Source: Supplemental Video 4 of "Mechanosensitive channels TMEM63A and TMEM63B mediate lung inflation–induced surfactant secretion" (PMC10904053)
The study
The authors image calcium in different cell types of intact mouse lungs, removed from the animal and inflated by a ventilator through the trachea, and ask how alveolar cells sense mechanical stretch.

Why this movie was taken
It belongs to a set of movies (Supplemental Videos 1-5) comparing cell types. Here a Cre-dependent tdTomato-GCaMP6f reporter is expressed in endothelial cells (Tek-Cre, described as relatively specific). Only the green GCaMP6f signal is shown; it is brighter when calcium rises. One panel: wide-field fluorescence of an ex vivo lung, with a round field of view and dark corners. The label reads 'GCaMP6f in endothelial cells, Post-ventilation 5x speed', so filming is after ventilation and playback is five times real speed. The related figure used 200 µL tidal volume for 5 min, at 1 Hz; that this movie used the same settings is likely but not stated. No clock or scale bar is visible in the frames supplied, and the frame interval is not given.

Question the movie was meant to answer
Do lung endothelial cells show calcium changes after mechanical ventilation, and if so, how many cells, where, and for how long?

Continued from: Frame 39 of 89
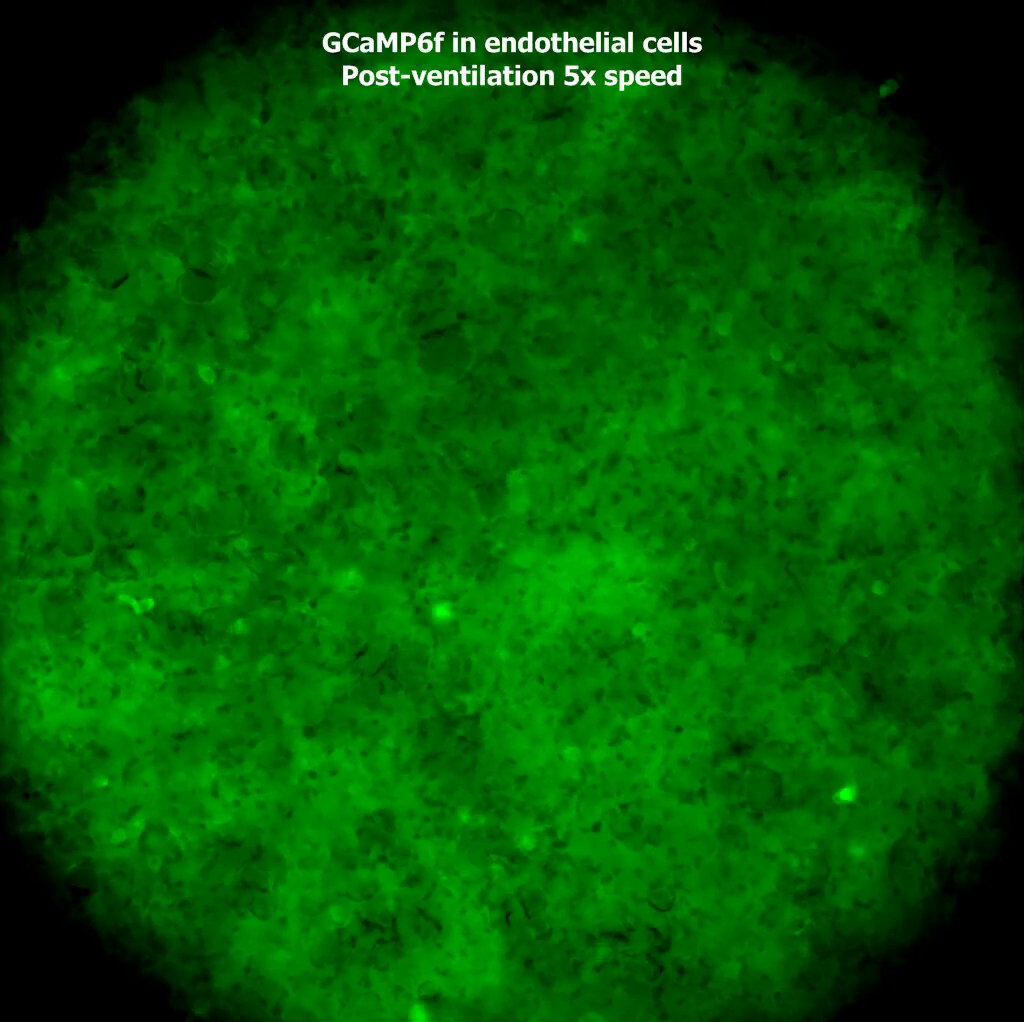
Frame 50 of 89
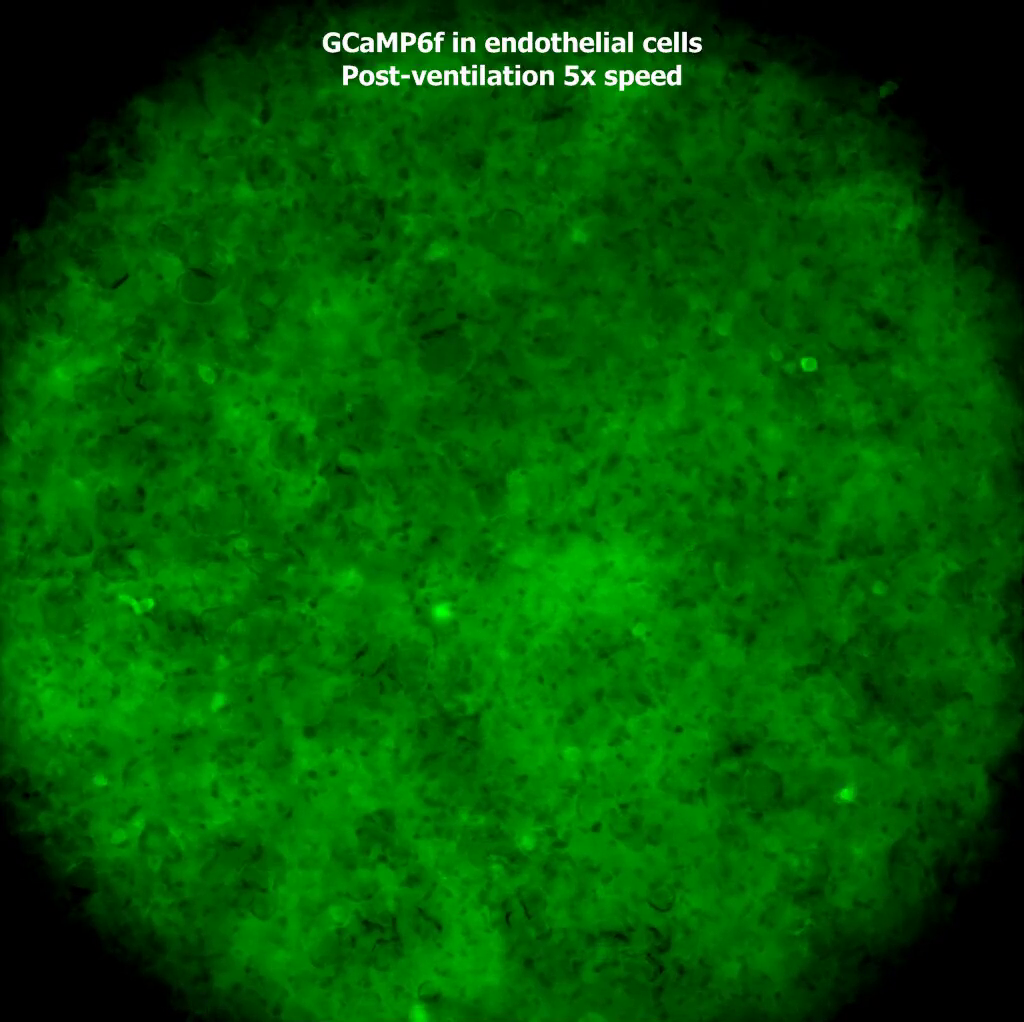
Single cells keep switching on while earlier responders clear their calcium, so the turnover continues without recruiting the capillary bed. A rounded cell in the upper tissue goes from near background to a sharp GCaMP6f ring within about two sampled steps, then holds close to that level. This again suggests a fast trigger followed by entry or repeated release that balances pumping. A faint compact cell close beside it does not follow, so even at short range calcium shows no sign of passing between them, although that cell might simply be unable to respond.

Two weaker, blurrier cells rise soon after, far apart but in the same sampled step, probably with smaller responses or lying deeper. The cell at the far upper margin has lost only about a third of its extra signal and is still clearly raised; the strong responder in the lower tissue has fallen by a similar share, while the one at the lower margin stays high. The mesh remains steady. The new cell's compact ring matches the first responder's, which suggests a recurring responding cell type but does not establish whether it is endothelial or blood-lineage.

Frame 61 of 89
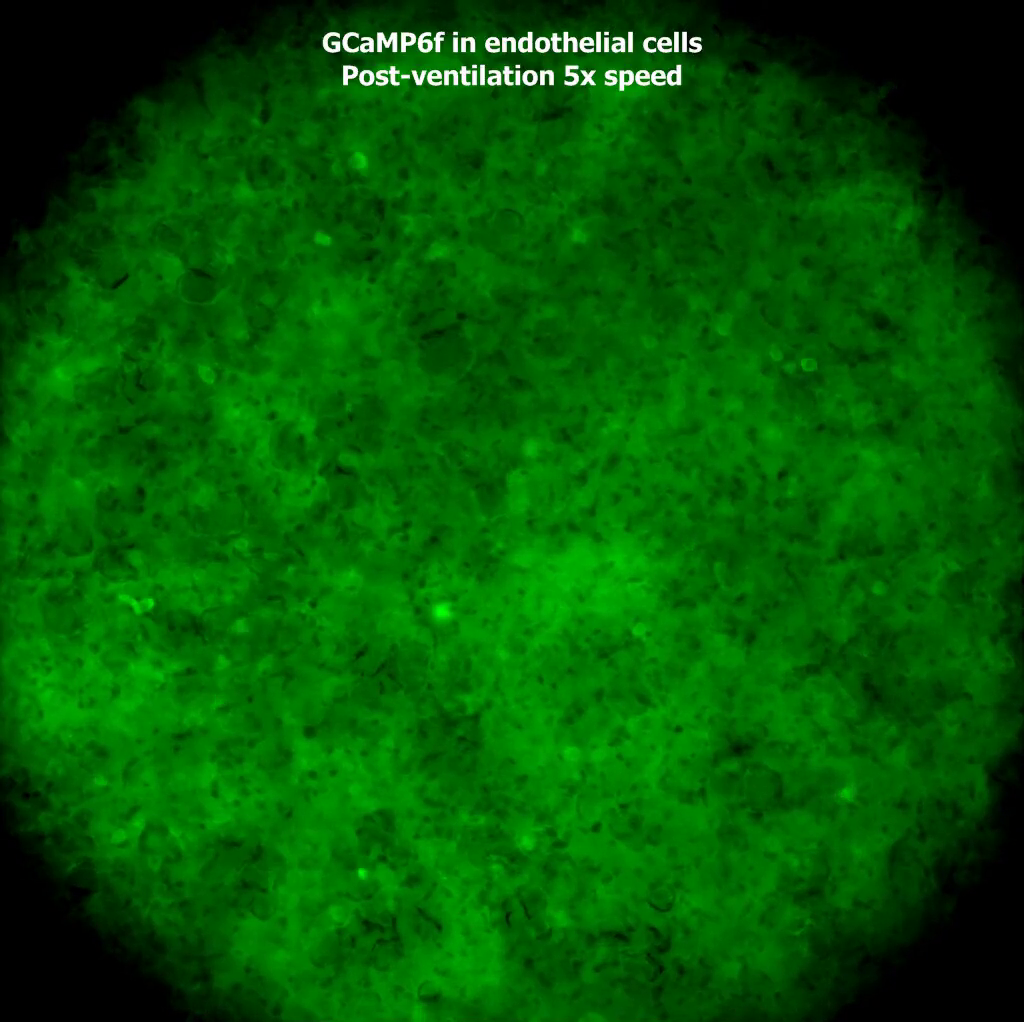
Calcium clearance continues in the older responders while new single cells take their place and earlier ones begin to fire again. The ring-shaped cell that fired last loses more than half of its extra GCaMP6f signal over several frames but keeps its outline. This places the loss in calcium rather than in the cell leaving, as expected if pumps win once entry or release wanes. The compact cell beside it looks at most slightly clearer, too weak a change to show transfer between them. The lower-margin cell and the strong lower responder also fall, and a weaker cell fades into the mesh.

Two compact cells in the upper tissue switch on and stay bright, one abruptly and the other climbing over about ten frames; although fairly near each other, their different courses could be chance. A small spot appears abruptly in the lower tissue at the end. In the lower tissue, the compact cell that was bright when filming began and then faded rises again in place, and the abrupt responder left of the central cell starts a second, gentler rise. Repeat firing shows that these cells had recovered enough to respond again. The central cell, which had brightened gradually, still shows no decay, so its calcium is probably held up by continued entry. The capillary mesh shows no visible collective response.

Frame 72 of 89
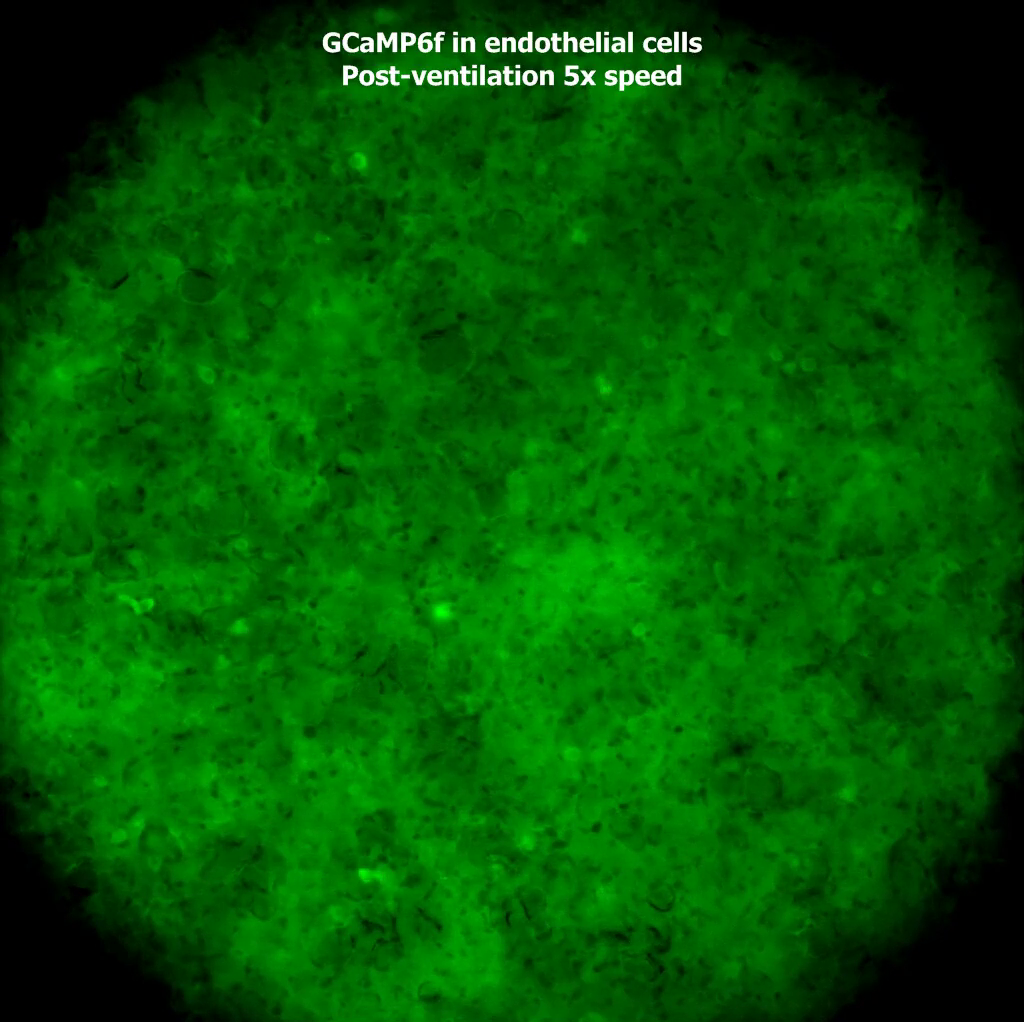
The small spot that appeared in the lower tissue extends into a two-lobed bright body in one sampled step, holds for several frames and is then starting to dim. Calcium probably started at one end of an elongated cell and engaged the rest through calcium-triggered store release, echoing the oval cell's spot-then-fill sequence. Alternatively, the second lobe is an adjoining cell. Tissue touching the second lobe then brightens slowly, by roughly 8% by the end, while mesh farther off stays flat. This is the first candidate for short-range spread, though a slower response of a neighbouring or deeper cell would look the same in wide-field.

Elsewhere, the abrupt responder left of the central cell carries its second rise to a peak about two thirds as high as its first, so its calcium machinery had reset. A compact cell in the upper central tissue switches on late from background. Of the two recent upper responders, one fades nearly into the mesh over several frames while the other persists, so clearance times differ even between near neighbours. The last ring-shaped cell is now barely visible. Asynchronous turnover continues, still in few cells.

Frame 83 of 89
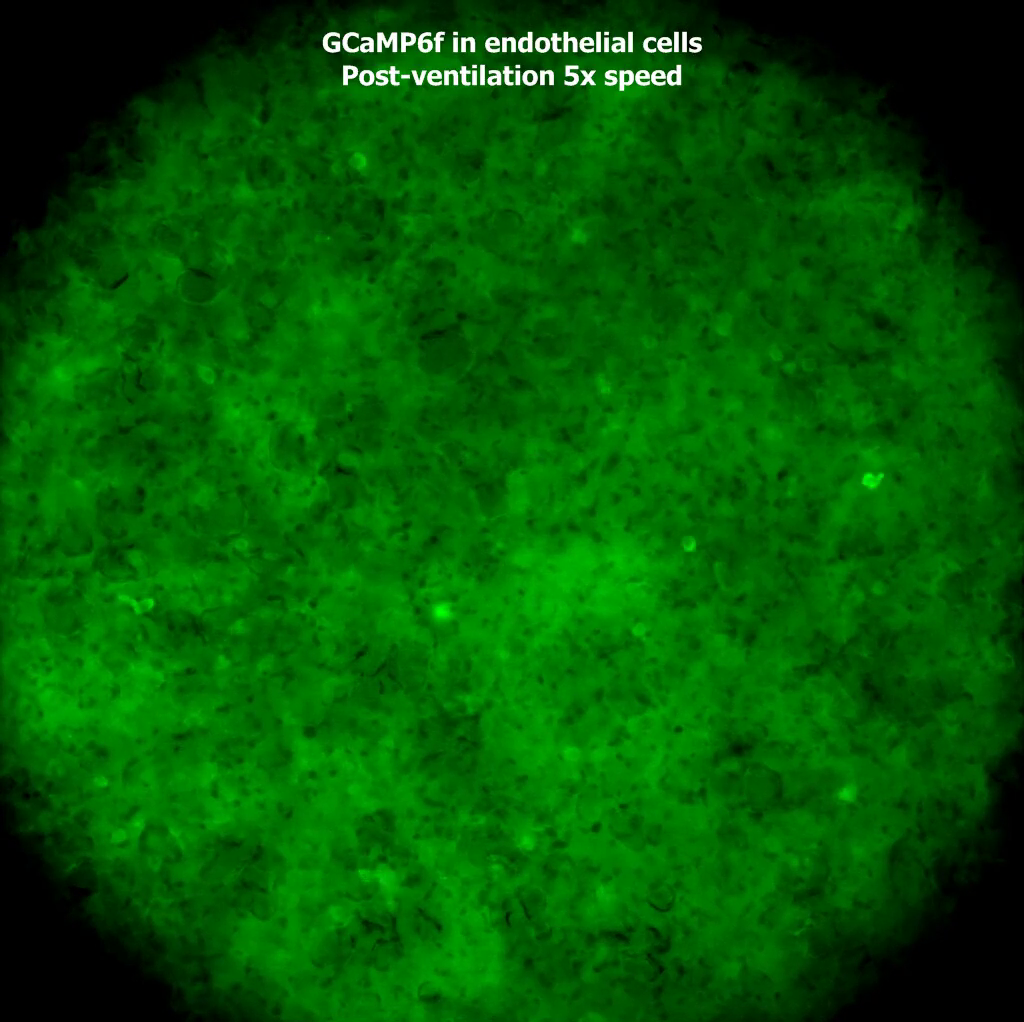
The first ring-shaped cell fires again, and a new cell with an irregular, lobed outline fires with it. The ring returns at exactly the same place with the same dark centre, after having faded almost to background, so one cell has recovered and re-triggered rather than a new one appearing. Both cells rise to a low GCaMP6f level early in the interval, hold there briefly, then step higher in the same sampled step and stay high. This two-stage rise resembles the oval cell's, and probably reflects a small initial entry or release that later triggers a larger store release. They lie several cells apart with steady mesh between, so the paired timing suggests a shared trigger or chance rather than a wave. The lobed cell could be branched, a leukocyte or two touching cells. The strong lower responder also climbs again, more slowly.

Beside the fading two-lobed body, the adjoining tissue keeps brightening, to about 17% above its earlier level, and the bright zone widens by roughly two cell widths. Calcium may be passing slowly to neighbours or rising in a flatter cell there; this is the one site where something like local spread is visible. The two-lobed body itself loses most of its signal, the upper central responder about a third, and the twice-firing cell left of the central one about half. Clearance thus still works late, while the capillary bed as a whole does not respond.

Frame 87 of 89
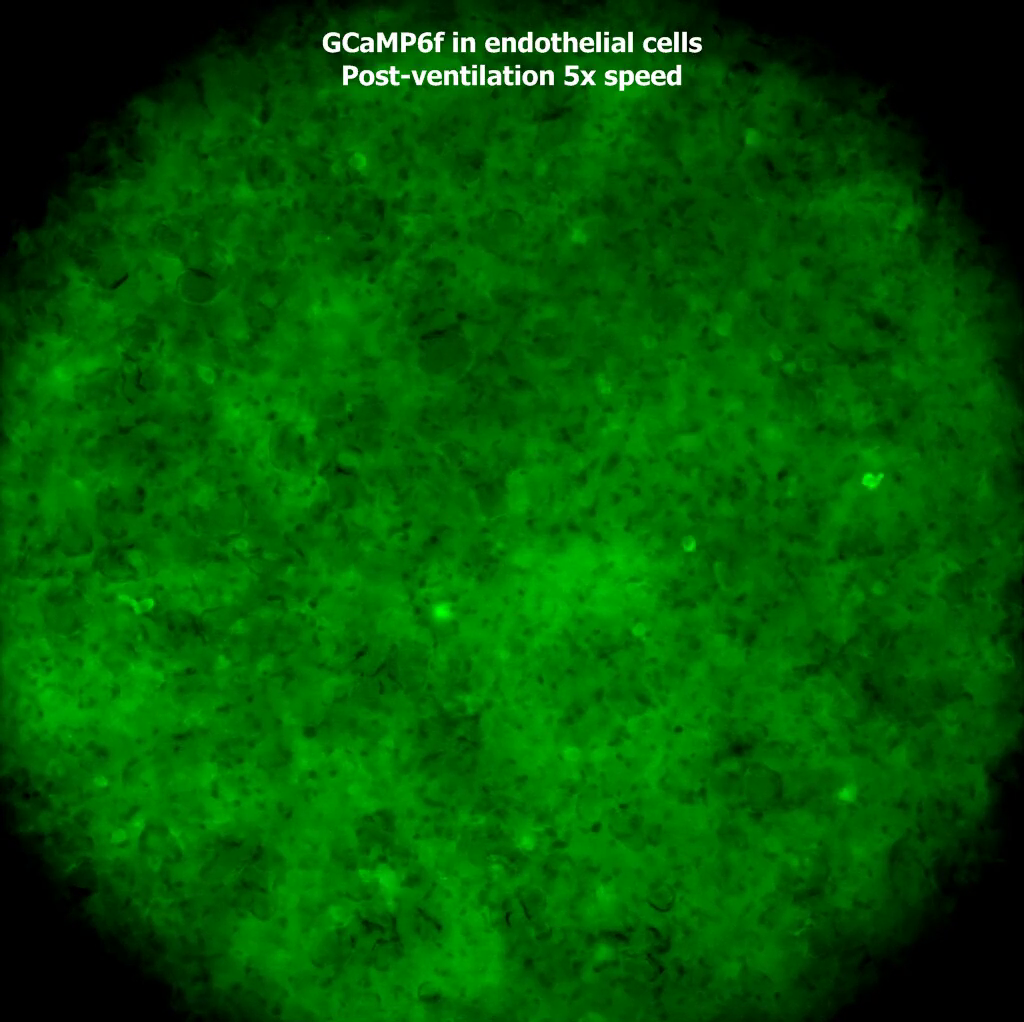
One more cell in the alveolar wall, in the upper tissue toward the margin, has probably just raised its calcium. Its compact GCaMP6f signal emerges from background in the newest view, as abruptly as the earlier onsets. It is weak and blurred, so the response may be small or the cell may lie deeper, and whether it will be sustained is not yet known. The rounded cell in the lower tissue that was bright at the start also brightens again in place, to a level well below its first, and another blurred cell in the upper tissue continues a rise that began just before.

The pair that rose together, the returning ring and the lobed cell, hold their levels with almost no decay. Their calcium has probably settled on a plateau where entry or repeated release offsets pumping. Their neighbours remain at capillary-mesh brightness. Only the tissue beside the former two-lobed body still gains signal, slightly.

First and repeat onsets therefore continue close to the movie's end, mostly one cell at a time, while the capillary bed shows no collective response. A weak rise in flat capillary cells could still be hidden by out-of-focus signal.

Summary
Capillary endothelium lines the alveolar walls as a thin mesh strained by inflation. In other work, stretch-gated entry and store release raise its calcium, and pumps clear it. Here the mesh showed no collective rise; its GCaMP6f signal fell about 13%, mostly in the first 19 frames, probably by bleaching. Roughly 25 scattered sites, mostly compact cells, raised calcium, many within one or two sampled steps and a few blurred ones over about ten frames. A ring-shaped cell fired at frame 3 and an oval cell by frame 6; others then took turns, with onsets still occurring at frame 87. Clearance was slower and unequal. At least three cells fired twice: the ring cell (frames 3 and 75-78), a compact cell left of the centre (26 and about 60) and a lower cell already bright at frame 1 (again at 51). Two more rose again partially near the end.

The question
The movie answers partly. After ventilation, calcium changes were sparse: about 25 sites in a dense capillary bed, without an obvious hotspot. Completed responses mostly stayed above half height for about 11 to 27 frames; the central cell, rising gradually from about frame 20, stayed high from about frame 30 to the end. New views arrive only every two to three frames and the playback rate is not given, so seconds cannot be stated.

The sister movies put this in proportion. Counted the same way, AT2 cells after ventilation gave about 300 rising sites, AT1 with some AT2 about 50, macrophages none, and AT2 before ventilation one or two. These are single films with different reporter patterns, so only the large differences count. None of the films compared shows endothelium before ventilation, so ventilation cannot be named as the cause here. Nor does the movie establish that the responders are endothelial. Responses that ended before filming, or weak ones hidden by wide-field blur, would be missed.

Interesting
First, several cells fired again at the same site after recovering (ring cell at frames 6 and 83, nearly silent at 61). Their calcium machinery resets, arguing against terminal injury. The repeats are nearly certain, the mechanism unknown; longer recordings with and without store depletion would test it.

Second, the central cell kept calcium high while others recovered. Sustained entry or damage could explain this; the rise is certain, the cause is not, and its brightest part nears the display limit. Removing external calcium, blocking TRPV4 or Piezo1, and adding a membrane-impermeant death dye would separate them.

Third, responders almost never recruited neighbours, although other work reports connexin 43 spreading calcium-dependent responses in lung capillaries (cited in PMC3651233), and in living skin just over half of capillary endothelial cells were active within 17 minutes (PMC12393453). One exception is possible: beside the two-lobed cell, tissue brightened slowly by about a fifth between frames 63 and 87. That brightening is fairly sure; spread between cells is a guess. Responders may be poorly coupled endothelial cells or Tek-Cre-marked blood cells; the silent macrophage movie makes macrophages less likely but does not exclude other leukocytes. CD31 and CD45 staining of the imaged cells would test this. An inducible Cdh5-Cre alone would not settle it, because it can also act in blood-lineage cells (PMC6525206).

